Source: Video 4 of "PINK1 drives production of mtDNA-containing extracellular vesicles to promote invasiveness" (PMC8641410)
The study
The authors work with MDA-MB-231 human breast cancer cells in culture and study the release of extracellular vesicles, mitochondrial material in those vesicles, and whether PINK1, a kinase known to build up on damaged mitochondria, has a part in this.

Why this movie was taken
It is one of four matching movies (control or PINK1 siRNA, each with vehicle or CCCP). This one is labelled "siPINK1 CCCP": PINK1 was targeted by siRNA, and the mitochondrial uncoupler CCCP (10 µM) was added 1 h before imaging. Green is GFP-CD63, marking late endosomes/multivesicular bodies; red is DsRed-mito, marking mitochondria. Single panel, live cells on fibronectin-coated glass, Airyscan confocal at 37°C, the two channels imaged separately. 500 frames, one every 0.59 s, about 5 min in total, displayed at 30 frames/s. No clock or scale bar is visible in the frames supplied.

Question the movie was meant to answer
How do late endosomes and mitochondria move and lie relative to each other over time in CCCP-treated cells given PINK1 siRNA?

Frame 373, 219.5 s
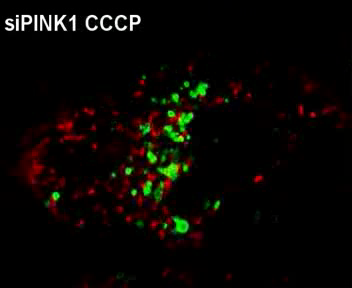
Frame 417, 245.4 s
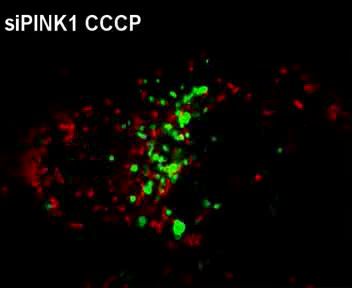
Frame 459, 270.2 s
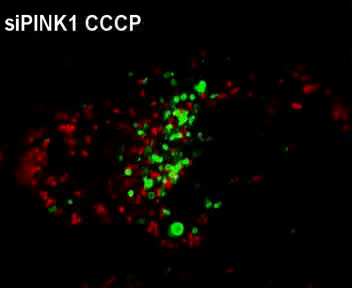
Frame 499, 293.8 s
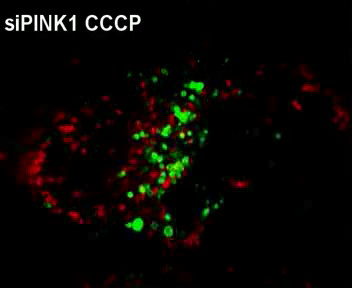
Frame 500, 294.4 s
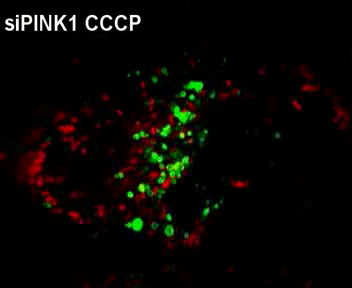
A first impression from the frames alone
The largest late endosome departs abruptly with a pointed leading tip and tows a small docked ring. Seen: the endosome holds its place for about 280 s, then travels roughly three of its own diameters along the margin. A pointed tip appears at its front as the run begins and is still there when it slows. A small CD63 ring swings to the rear, follows, and is left behind by about 292 s. Inference: a tether was released, or enough motors engaged to pull out membrane. Towing would mean a docking link can carry load before it breaks.

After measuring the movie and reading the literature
A parked endosome departs with a docked neighbour
In one cell, the largest late endosome stayed in place for almost five minutes, then ran about 6 µm with a short knob at its front, while a small ring at its side swung behind, kept a steady distance for about ten seconds and was left behind.

Two tests the stronger claims need are missing or negative. No motor, microtubule or tether is labelled, so why the endosome left cannot be tested. Measured independently, frame-by-frame steps of the body and the ring are not significantly correlated (r = 0.32, p = 0.14, and r = -0.06; 13 steps).

What is seen is one event in one cell. The largest CD63 body stayed within about 11 px for 475 frames, then moved 41-42 px along the lower margin, nearly three diameters and roughly 6 µm, on an almost straight path. It began at about 0.74 µm/s, nearly paused and sped up again. Mitochondria nearby shifted at most 0.4 px, so this is not drift or flow. A directed run is the ordinary reading: late endosomes switch between confined and directed motion (PMC8316374). Motors and track are inferred.

The front tip appears in one frame as the run starts, points along it and persists. It keeps its length through fast and slow phases, is as bright as the body and has a shallow neck at the end. A small vesicle at the front fits at least as well as a tube pulled out by motors. Protrusions or touching vesicles also marked 171 of 475 earlier frames without a run.

The small ring was docked before the run. It stayed still as the body left, so it seemed to swing to the rear. Then its outer edge trailed the body by 5.3 +/- 0.5 px, in 17 usable frames, while the body's rear moved about 24 px. At 292.6 s a gap opened and the ring stayed behind. The steady gap favours attachment, either a docked vesicle or a rear bud later cut off; the uncorrelated steps leave a coincident track possible. The ring was kept at 2.5-3.3 px/frame and lost at 1.7-2.3, so I do not support the idea that load broke the link.

The full sequence was not found in the other three movies, but two CD63 rings meet, shift together and part in the untreated control. Nothing here points to CCCP or PINK1. The paper's Fig. 5 shows this body parked and plots mitochondrial contacts only; I found no mention of the run. Docked vesicles, hitchhiking and motor-driven deformation are known. What remains is a clear single example, of modest interest.

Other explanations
1) Drift or cytoplasmic flow: landmarks <=0.4 px while the body moved 41 px; <2%.
2) Ring moving on its own track, coincidentally alongside: favoured by uncorrelated steps; opposed by the steady gap and prior docking. About 25%.
3) Rear bud or tubule of the same endosome, cut at 292.6 s: gives the same steady gap; opposed by ring shape before the run and free hinging. About 20%.
4) Tip is a separate vesicle arriving from another plane: appears in one frame, late neck; a CD63 ring ahead of the body faded at frames 466-468, with no continuous track linking them. About 55%.
5) Tip is membrane pulled by motors: onset and direction match the run; length does not vary with speed. About 45%.
6) Tether release starts the run: untestable. A ring appears at the vacated spot from about frame 484; no evidence that it held the body.
7) CCCP or PINK1 siRNA effect: untestable with one cell per condition; paired movement also occurs in V1 and V2.

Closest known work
Nearest opened: PMC8316374 (passages), SNX19 tethers endolysosomes to the ER and restricts motility; confined and directed populations with microtubules labelled. Same: parked versus running endolysosomes. Differs: the passages read show no leading tip or docked partner.
PMC4071412 (passages), review: endosomes pause and elongate under opposing motors (Dictyostelium, HeLa); motor-dependent tubules. Same: motors deform endosomes. Differs: early endosomes, no docked partner.
PMC8186482 (passages): tethered vesicles around multivesicular bodies by electron microscopy. Same: docking on a large body. Differs: tethers seen by EM; movement of pairs not found in the passages.
PMC4637876 (passages): liposome-loaded compartments extend short tubules or move when anchored to microtubules. Same: short tubule and movement. Differs: artificial load.
PMC6890474 (abstract only): RNA granules hitchhike on lysosomes. PMC9882315 (abstract only): organelle hitchhiking on fungal endosomes. PMC12459091, PMC10203878 (abstracts only): motor-driven lysosome tubulation.
Left as new: only the specific sequence of one docked CD63 ring hinging behind a running multivesicular body and being dropped.

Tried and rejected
Step correlation as proof of towing: first r = 0.54 was partly circular; independent edges gave r = 0.32 (p = 0.14) and -0.06 (p = 0.58). Load-breaking: body was slower at loss than early in the run. 'No comparable movement elsewhere': withdrawn after the looser survey. Tip as run-specific by counting protrusions: 171 of 475 pre-run frames also exceeded 4 px, mostly touching vesicles and bulges, so a protrusion alone does not predict a run. Tip as the docked ring moved to the front: both visible at frame 476. Ring centroids of frames 492-496 in a check are contaminated by the body; lab-frame edges used instead. Rim-shaped red on the body looks like colour compression or bleed, not mitochondria. First drift script failed, rerun in a check.

